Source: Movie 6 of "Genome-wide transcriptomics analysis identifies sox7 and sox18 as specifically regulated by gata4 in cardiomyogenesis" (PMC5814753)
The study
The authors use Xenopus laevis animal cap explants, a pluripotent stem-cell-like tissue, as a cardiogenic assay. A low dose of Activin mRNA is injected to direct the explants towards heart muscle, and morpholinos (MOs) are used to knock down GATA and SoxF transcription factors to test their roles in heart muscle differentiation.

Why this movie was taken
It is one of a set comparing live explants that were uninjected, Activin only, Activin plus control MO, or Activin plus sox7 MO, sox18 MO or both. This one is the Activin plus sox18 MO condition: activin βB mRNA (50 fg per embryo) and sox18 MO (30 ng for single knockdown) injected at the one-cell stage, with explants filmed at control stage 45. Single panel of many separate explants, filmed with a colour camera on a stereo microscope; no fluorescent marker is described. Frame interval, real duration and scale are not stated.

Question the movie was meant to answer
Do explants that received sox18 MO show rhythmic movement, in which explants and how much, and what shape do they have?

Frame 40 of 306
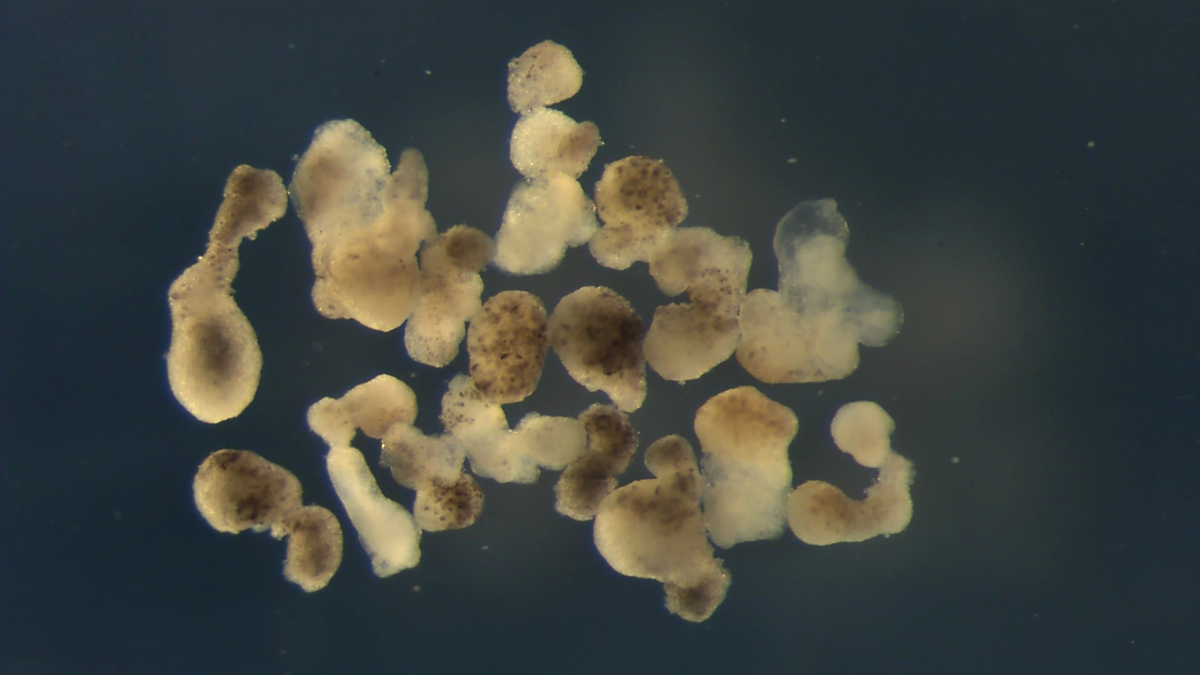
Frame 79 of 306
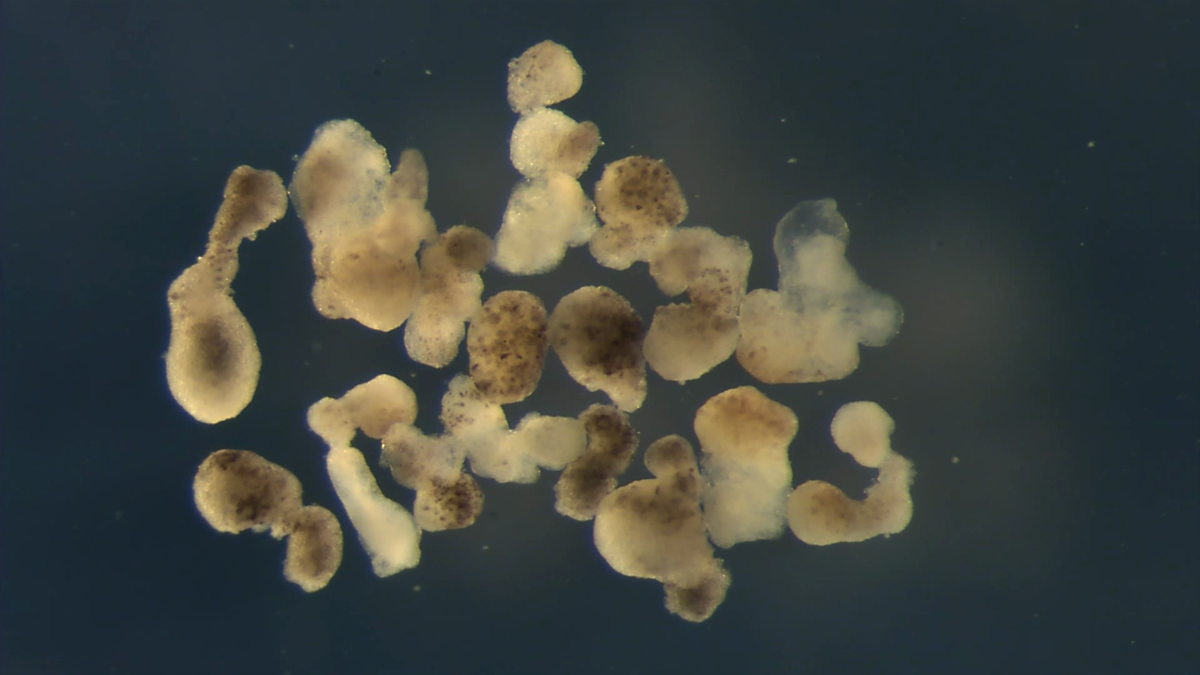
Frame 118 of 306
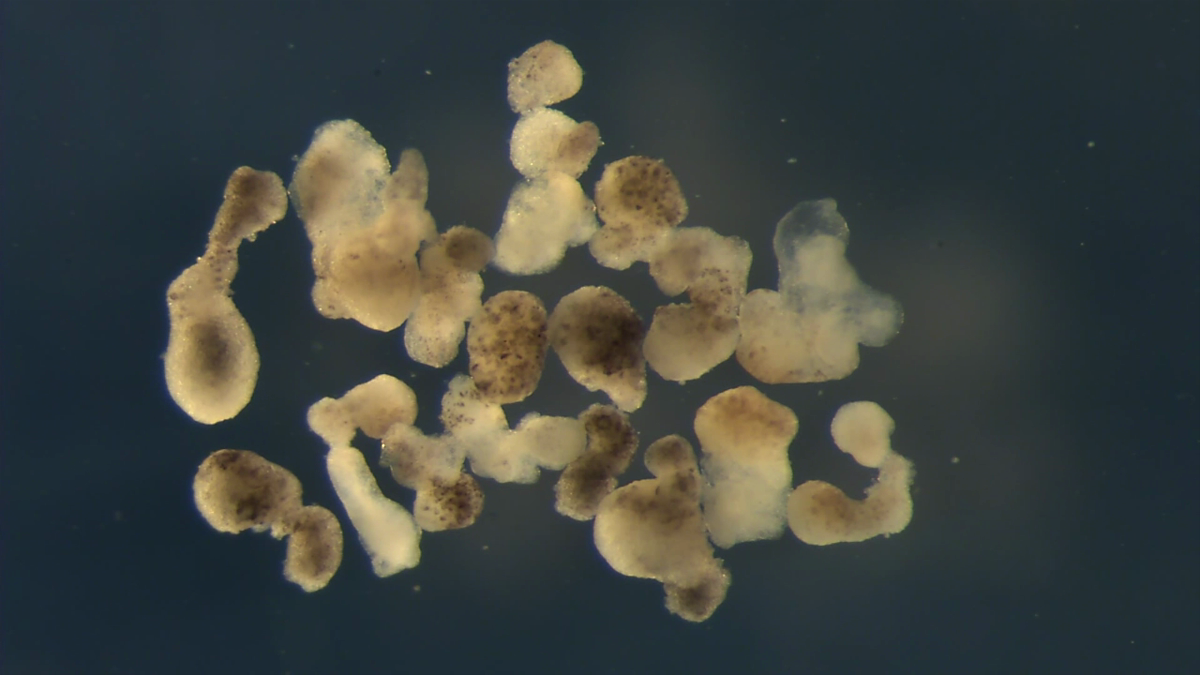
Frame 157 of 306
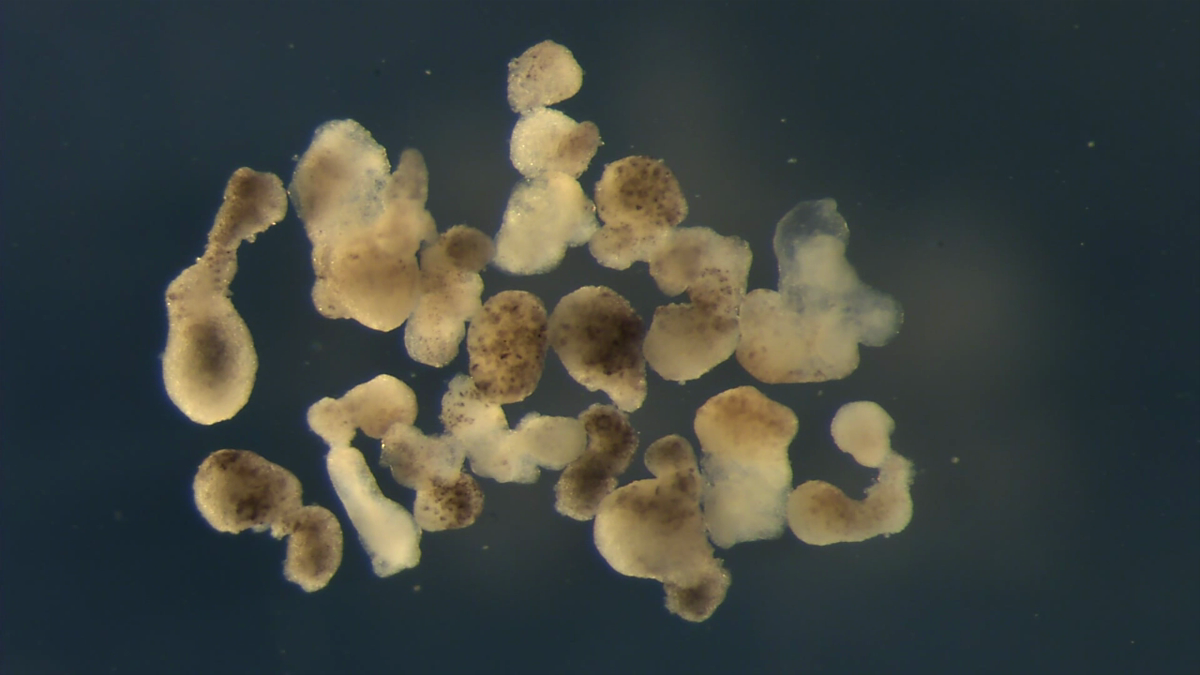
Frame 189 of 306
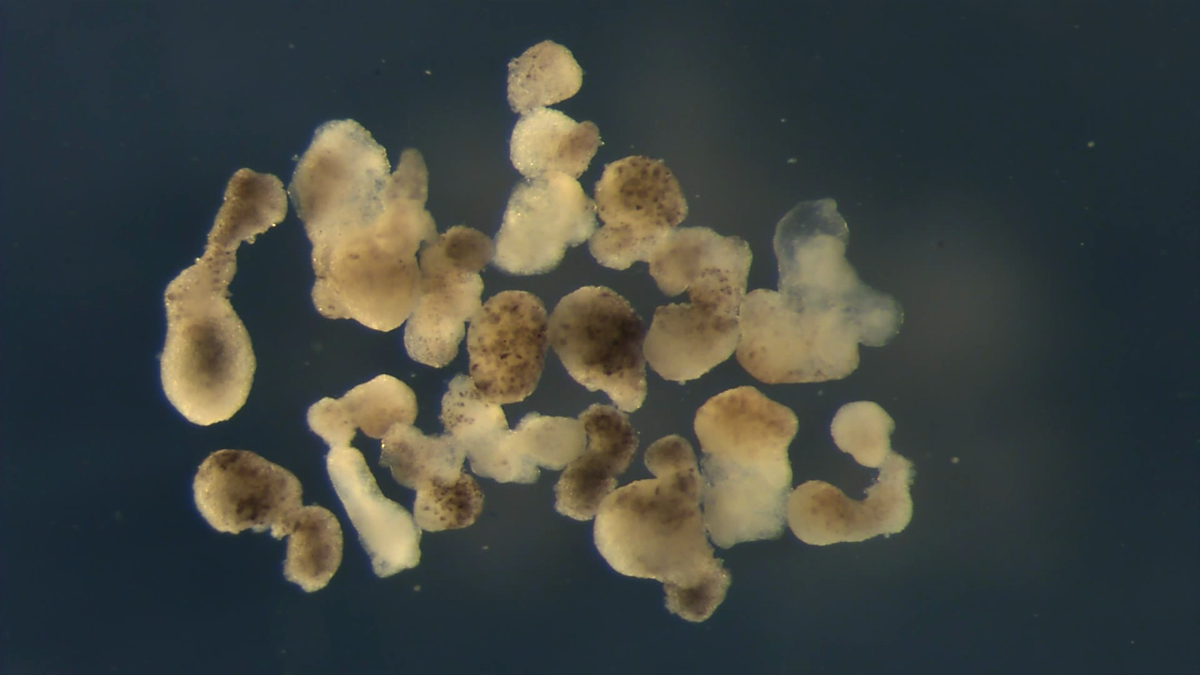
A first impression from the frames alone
The far end of the beating explant moves a few frames after the dark lobe, which could be conduction rather than passive pulling. The frame-by-frame notes record that the dark lobe jerks first and the far end follows a few frames later in several beats. The notes read this as mechanical pulling. A purely elastic pull should reach the far end almost at once, so a repeatable lag could instead mean a conducted wave, with a pacemaker in the lobe and a second contractile region downstream. That would imply an organised, heart-like sequence despite the sox18 MO. A viscoelastic lag, or slack being taken up, remains possible. The contact sheets are sampled too coarsely to settle it.

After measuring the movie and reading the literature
Far end of beating explant lags dark lobe
In one small beating frog-tissue explant, the far end reaches half of its movement two to three video frames after the dark lobe and peaks four to seven frames after it on all five beats, but soft tissue being dragged explains this at least as well as a conducted heartbeat wave.

The tests that would settle conduction, a calcium or voltage signal and a cut at the waist, cannot be run on this movie, and the one that could, whether motion starts later with distance, came out against a simple wave. Half-rise is about 2-3 frames in the lobe and neck, about 6 just below the waist, and about 4 at the far tip, which therefore moves before nearer tissue.

The lag itself is real, in one explant and 5 of 5 beats. The far end reaches half-rise 1.7-3.5 frames after the lobe, its peak 4-7 frames later and half-relaxation 5-9 frames later. Edge tracing also shows late motion. About 14% of steps are near-repeated frames and most beats start at a similar place in that cycle, but the lag remains when repeats are removed.

It is not an instant tug. The lobe moves up and right, away from the far end, and the neck stretches about 3% in projection. The far end swings right with a tiny dip, then rises as the lobe relaxes. An instant scaled copy of lobe motion fails.

The evidence on cause is split. Sideways motion is better predicted by soft, slowed following than by a delay in 5 of 5 held-out beats; upward motion is better predicted by a delay in 5 of 5. The far end narrows in 5 of 5 beats and the middle shortens late in 5 of 5, both beyond a random-onset null. But narrowing does not start resolvably later than the lobe, is seen by edge tracing in only 2 of 4 rows, and pulled or tilted tissue could narrow too. My judgement is passive following 50%, a conducted second region 25%, slower tissue activated together 15%.

Late parts are not confined to sox18 MO. In the Activin-only explant of mmc2 the small chamber's tip lags other regions by about 5-8 frames; mmc4 matches partly, mmc5 and mmc6 show no clear repeat, and the uninjected movie was not tracked. With one explant, nothing follows about sox18 and beat order.

The paper counts beating explants, 10 of 42 with sox18 MO against 43 of 52 with Activin, and I found no timing in the passages and figures opened. Video mapping of contraction spread and regional muscle differences in frog cap explants are known. What is new is only this lag in one explant.

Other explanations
1) Conducted wave with a second contractile region in the body: about 25%. For: late axial shortening in 5 of 5 beats; far-end narrowing -0.55 to -0.74% in 5 of 5 beats (null SD 0.16, most negative -0.49); upward motion fits a delay better. Against: half-rise is not ordered by distance; narrowing starts 1.6 (SD 1.8) frames after alignment, not resolvably late; edge tracing shows narrowing at rows 328 and 335 only, not consistently at 345 and 355; no calcium or voltage signal.
2) Near-simultaneous activation with slower contraction or relaxation in the body: about 15%. For: small start difference, large peak and relaxation difference. Against: no independent evidence of muscle there.
3) Tilting, out-of-plane motion, or lobe and body being two touching pieces: about 9%. For: one 2D view, lobe overlaps neck, projected strains could be tilt. Against: reproducible in-plane motion.
4) Codec or tracking artefact for the main lag: about 1%. Against: 5 of 5 beats, two tracking methods, survives removal of repeats.
5) Instant scaled elastic pull: rejected. Held-out R2 0.77-0.88 for x and -0.11 to 0.03 for the upward motion.

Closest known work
Nearest opened: PMC6895104 (passages), which tracks beating cardiomyocyte tissue in video and maps contraction origins and propagation; same kind of measurement, different tissue. What is left as new is only this lag in one sox18 MO frog explant.
PMC5814753 (source, passages and Figs 1-4, S1): same explants, scored beating or not; no internal timing.
PMC4798847 (passages): GATA4-injected Xenopus caps contain regions with different heart-muscle markers; makes regional difference plausible, no beat sequence, no sox18 MO.
PMC5747520 (passages): calcium mapping of inflow-to-outflow propagation in zebrafish heart; has the electrical-type evidence missing here.
PMC5715694 (passages): review of embryonic conduction; no speed comparison is possible without scale and frame rate.
PMC5988223: search hit only, not opened.

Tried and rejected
Instant scaled pull: rejected. Smooth onset gradient from lobe to far end: came out against; the far tip precedes the nearer body. My earlier claim that the beats fall at different repeat phases: wrong, withdrawn; replaced by removing the repeats, lag remains. Narrowing of the whole far end by edge tracing: only 2 of 4 rows. Passive control: two pieces above the other beating explant move about 0.1 px with no start lag, but their attachment is uncertain. The bottom of that explant lags 1.5 frames at half-rise, 3 at peak, 8.7 at half-relaxation, over 3 beats. Large lobed explant: two slow events only, no useful lag map. Cannot be run on this movie: calcium or voltage imaging, cutting at the waist.

